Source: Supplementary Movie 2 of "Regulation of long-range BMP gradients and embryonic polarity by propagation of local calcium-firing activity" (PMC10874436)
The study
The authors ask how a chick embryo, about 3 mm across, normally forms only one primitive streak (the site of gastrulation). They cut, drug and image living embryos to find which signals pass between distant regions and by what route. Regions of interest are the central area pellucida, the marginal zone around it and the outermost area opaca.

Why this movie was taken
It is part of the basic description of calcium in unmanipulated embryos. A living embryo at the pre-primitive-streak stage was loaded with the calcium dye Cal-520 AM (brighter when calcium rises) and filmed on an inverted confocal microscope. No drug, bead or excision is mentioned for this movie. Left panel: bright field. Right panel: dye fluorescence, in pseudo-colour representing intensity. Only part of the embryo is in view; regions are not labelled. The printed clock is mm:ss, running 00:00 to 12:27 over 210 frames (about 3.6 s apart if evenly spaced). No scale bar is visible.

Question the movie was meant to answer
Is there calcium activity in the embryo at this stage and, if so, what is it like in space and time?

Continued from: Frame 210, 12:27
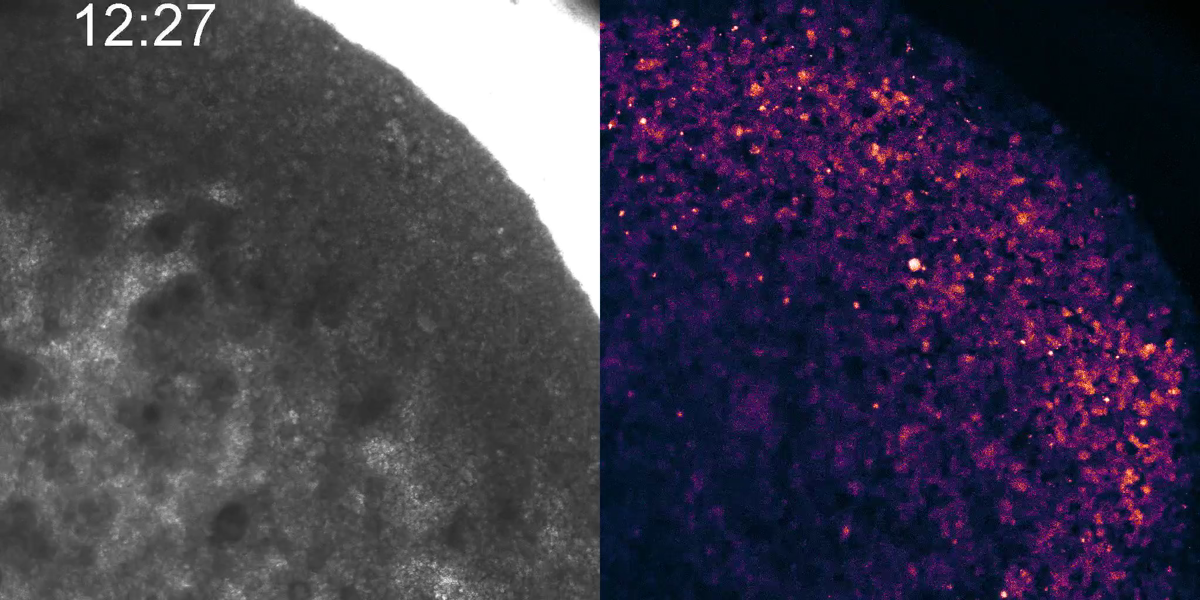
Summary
The early blastoderm is a sheet of cells that normally hold cytosolic calcium low. Here, unstimulated cells repeatedly break that resting state. At 00:00, Cal-520 is uneven, strongest in a broad peripheral band (probably area opaca and marginal zone), which alone could reflect loading or thickness. By 01:24, about nineteen sites had risen, most strong ones within 10–30 seconds, and by 02:33 several were recovering, showing real, reversible transients. Over 12 minutes there were roughly a hundred detectable transients, typically staying above half height for about 80 seconds (mostly 45 seconds to two minutes) and recovering more slowly than they rose. The active set kept turning over, busiest in the first two minutes, with a further group of strong pairs from about 07:20 to 09:00. Interior cells fired much less often, one from 08:20 to about 09:51. Many active units were pairs, and several early sites fired again seven to ten minutes later, in two clear cases as a pair where a single round cell had fired. This suggests that part of the activity accompanies cell division. A last strong, rounded cell rose by 10:57 and was still high at 12:27. Store release, calcium entry and pump-driven clearance probably shape these events, but the movie does not identify the mechanism.

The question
Yes: this embryo has spontaneous calcium activity. In time it is sporadic, with rises over seconds to tens of seconds and slower recovery; in space it is local, mostly one cell or a pair. Firing is densest in the peripheral band, some way in from the rim, and sparse or absent in the centre. The authors describe it as particularly strong in the marginal zone, but no region is outlined here. The outer part of the band is about as bright with dye as its inner part yet fires less, so loading alone does not set the pattern, though it could hide weak interior events. No travelling wave appears in this field, and neighbouring cells do not fire in sequence more often than chance would allow. The movie answers clearly that activity exists (00:00–01:24 for onset, 02:33 for recovery, 07:24 and 10:39 for turnover and repeats), but describes its pattern only partly, in one region of one embryo for twelve minutes. Rarer, slower or fainter waves remain possible. Other work proposes that calcium firing propagates between cells through gap junctions and modulates BMP activity (PMC12945622); nothing here tests that, long-range communication or streak formation.

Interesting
1. Some firing cells may be dividing. In the mid-band, a large round cell is active from 00:00 to 02:30 and a doublet fires in its place from 07:26; laterally, a round cell fires at 00:40 and a doublet at 08:31. Elsewhere an early pair fires again as a longer pair (01:00 and 07:48). Confidence is moderate, because neither chromatin nor membranes are labelled. Image calcium with both markers and score what fraction of transients occur in mitotic or newly divided cells.

2. Sites are re-used more than expected. Thirteen repeats fell within about one cell width of an earlier event, against about five expected if positions were scattered locally. Not every repeat need be the same cell. Longer tracked recordings would show whether repeats stop at two, as division predicts, or continue, as an intrinsic oscillator predicts.

3. Pairs are tightly but not perfectly synchronised. In several doublets the halves rise within four seconds; in others one half leads by 14–25 seconds (mid-band at 07:24, outer band at 10:15). A cytoplasmic bridge between sisters, or gap junctions, could give such lags. Block gap junctions and measure the lag, or bleach one half of a pair to test for continuity.

